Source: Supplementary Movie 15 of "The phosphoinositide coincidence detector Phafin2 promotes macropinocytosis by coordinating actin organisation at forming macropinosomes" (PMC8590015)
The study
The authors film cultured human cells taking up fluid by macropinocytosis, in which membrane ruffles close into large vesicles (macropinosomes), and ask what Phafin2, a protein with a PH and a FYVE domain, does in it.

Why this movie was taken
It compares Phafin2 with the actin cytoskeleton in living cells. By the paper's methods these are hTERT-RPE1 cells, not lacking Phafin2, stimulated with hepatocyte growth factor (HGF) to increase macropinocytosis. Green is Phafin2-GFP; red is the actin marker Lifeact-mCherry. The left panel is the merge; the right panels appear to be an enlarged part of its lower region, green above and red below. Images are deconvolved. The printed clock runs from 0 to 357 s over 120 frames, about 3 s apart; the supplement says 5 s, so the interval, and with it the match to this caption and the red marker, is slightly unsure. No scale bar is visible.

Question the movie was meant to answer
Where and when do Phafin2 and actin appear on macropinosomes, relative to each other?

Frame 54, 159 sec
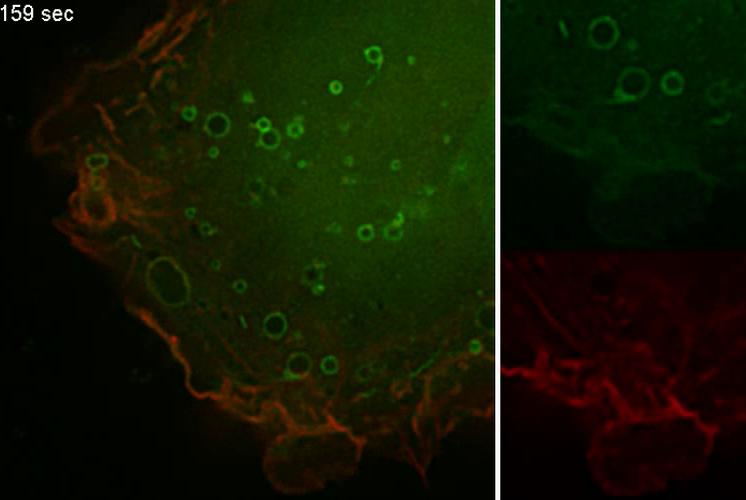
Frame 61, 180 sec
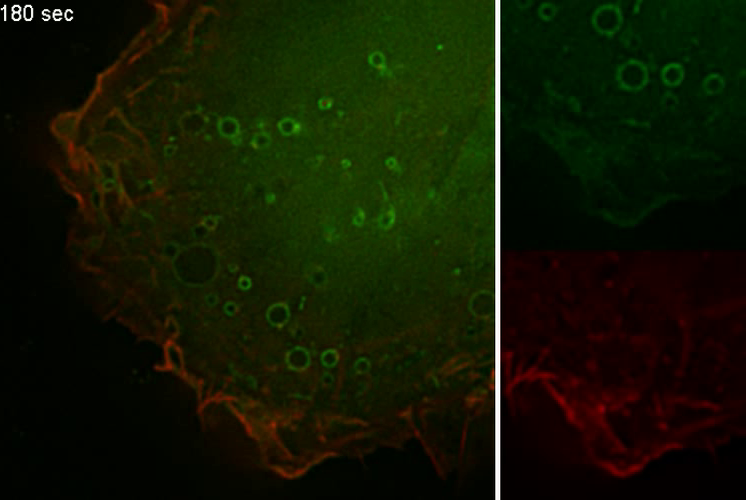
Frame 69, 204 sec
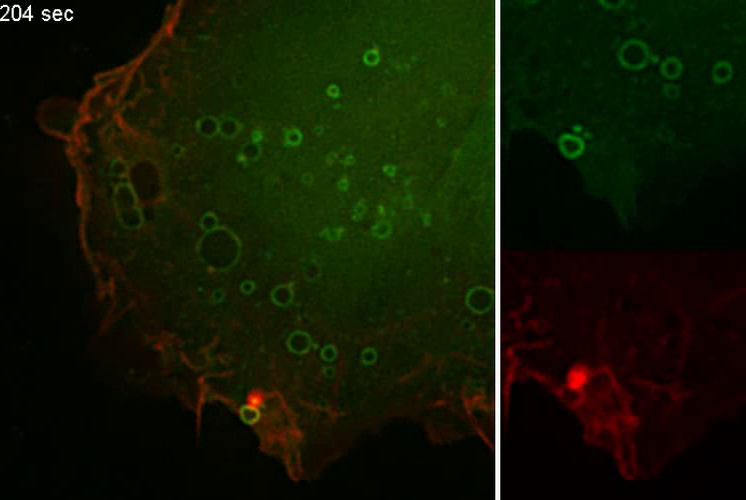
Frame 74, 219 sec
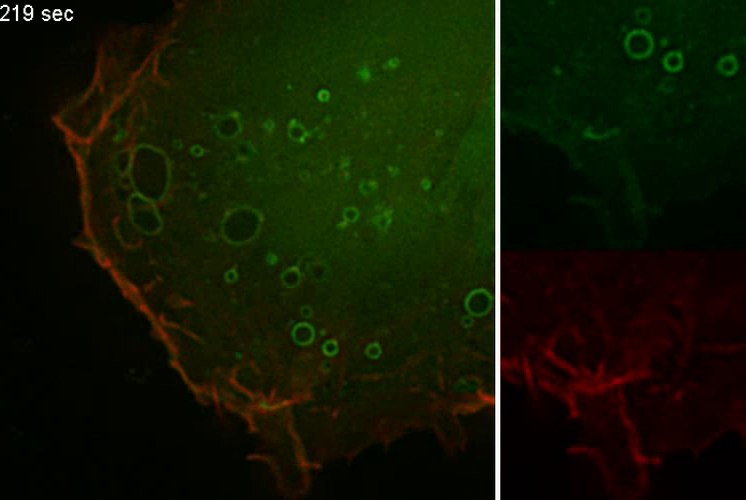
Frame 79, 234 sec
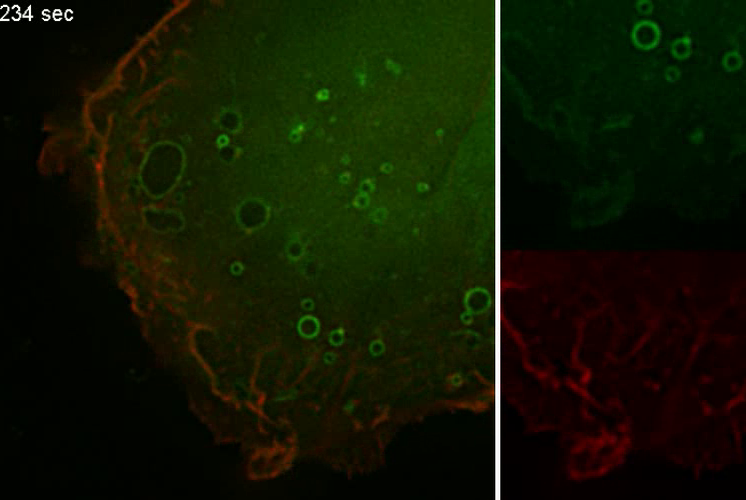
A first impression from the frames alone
An intense contracting actin shell collapses one lobe of a new macropinosome, then actin moves to the swollen partner. Seen: a Phafin2 ring appears in a weak actin loop at 192 s. By 201 s one lobe is inside a narrow, intense Lifeact shell. At 204 s that lobe is a solid actin spot, the brightest actin in the cell, and the adjoining lobe has become a full ring with strong Phafin2 and little actin. By 210-213 s the second ring is itself enclosed in intense actin and has lost Phafin2. Inference: the shell generates force and pushes fluid and membrane from one compartment to the next, with actin then assembling on whichever part still holds fluid. Passive shedding of leftover cup actin would not predict a flash this bright or its transfer. An actin comet, or two independent vesicles overlapping in projection, are alternatives.

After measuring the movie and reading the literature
Late actin flash on a shrinking, two-lobed macropinosome
In one cell, one newly swallowed fluid vesicle formed two lobes that were wrapped one after the other in an intense, short-lived actin shell and then disappeared as rings, while a second vesicle got a similar late actin flash and apparently survived.

What cannot be tested here comes first: there is one optical plane, no fluid marker, no seal probe and no perturbation. Whether actin contracts, pushes fluid or merely follows collapse is open.

What is seen is clear. A macropinosome near the margin appears as one Phafin2 ring about 1.6 um across with weak actin (frames 65-66), then elongates and pinches. At frame 68 its upper lobe sits in a complete Lifeact ring beside a small lower lobe. One frame later the upper lobe has no lumen and is the strongest compact actin signal in the movie, while the lower lobe is an open, Phafin2-bright ring. Within three more frames the lower lobe loses Phafin2, is enclosed in actin, shrinks and is gone. The first reader described this correctly.

Lobe areas change reciprocally between frames 68 and 69, 355 to 131 and 158 to 408 pixels. Transfer between connected lobes would give that, but so could a tilt or two vesicles. This sequence occurred once.

The order of signals occurred twice. At this pair and at a vesicle near frame 99, a strong actin rise follows the Phafin2 peak by two or three frames. I searched the movie for other marginal Phafin2 bursts and found about ten; the remaining eight show coincident, earlier or little actin. So late flashes are a minority, 2 of 10, in one cell. They also do not decide fate: a squeezed vesicle at frame 97 broke up without a flash, and the frame 99 vesicle seems to survive its flash.

The source paper covers much of this. It reports coats, squeezing, gaps and collapse. Its Supplementary Fig. S5 shows a constricted knockout vesicle whose FilaminA coat brightens to a ring before it fades, and about 4 of 18 wild-type vesicles that keep FilaminA and collapse. The present event may be the actin view of that failure. Its average curve has actin high before and with Phafin2, not after, so the late rise, and its appearance on two lobes in turn, are what remain. Because Phafin2 normally arrives after sealing, back-fusion would mean reopening, yet it remains a serious rival.

Transient actin shells are known on phagosomes, and contracting actin coats on secretory granules. This is a new case of a known kind.

Movie 16 is no independent check: it is a crop of this recording with a 5 s clock instead of 3 s, so lags in seconds are uncertain. Fast volumes with dextran, plus myosin II and Arp2/3 inhibition, would decide.

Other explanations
1. Back-fusion with the plasma membrane, the coat then closing on an emptying vesicle. For: at the margin, Phafin2 lost within a few frames, ring lost; the paper scores coat-retaining wild-type vesicles as collapsing or back-fusing (Supplementary Fig. S5c). Against: no opening seen; Phafin2 normally arrives after sealing (S4b), so it would have to reopen. 25%.
2. Escape through a gap, leaving a coat that condenses to a spot (paper's Fig. 6h). For: fits frames 68-69. Against: the lobe moved towards the margin, was re-coated and lost. 15%.
3. Two unconnected vesicles, or a focus change. For: single plane. Against: one elongated precursor; reciprocal areas; focus alone does not explain the brightest compact actin in the movie. 15%.
4. Actin comet. Against: actin rings the lumen at frames 68, 71 and 72. 3%.
5. Passive leftover cup actin. Against: weak actin at frames 65-66. 3%.

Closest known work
Nearest: PMC8590015 (source, opened). Same: actin/FilaminA coats, squeezing, collapse of coat-retaining vesicles, including a few in wild type. Left as new: in 2 of 10 bursts actin peaks after Phafin2, and in 1 it appears on two lobes in turn.
PMC2920849 (opened): Arp2/3-dependent actin flashes on fungus-containing phagosomes in macrophages, citing flashes on Listeria and bead phagosomes; same transient shell, but on phagosomes followed over hours.
PMC4359923 (opened): actin coats contract on fused secretory granules; same geometry, exocytic direction.
PMC3022777 (opened): actin force can sever a two-lobed particle at its neck in Dictyostelium; phagocytic cup, not a vesicle.
PMC8355319 (opened, passages): spherical precursors collapse back when PI3K is inhibited; no late shell in what was read.
PMC8654373, PMC8325962: abstracts only.

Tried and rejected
A general rule that late flashes decide survival: rejected, since one vesicle is lost without a flash and one survives it. First automated count was too permissive (336 hits, mostly inner endosomes); the stricter one recovers the three known events but still includes time-stamp and endosome detections, removed by eye, and misses at least the frame 14 burst. Movie 16 as a repeat: rejected, same recording. Repeated frames and merge bleed: excluded. Light-sheet Movie 14: too coarse. Volume conservation and exact lag in seconds: not claimed.

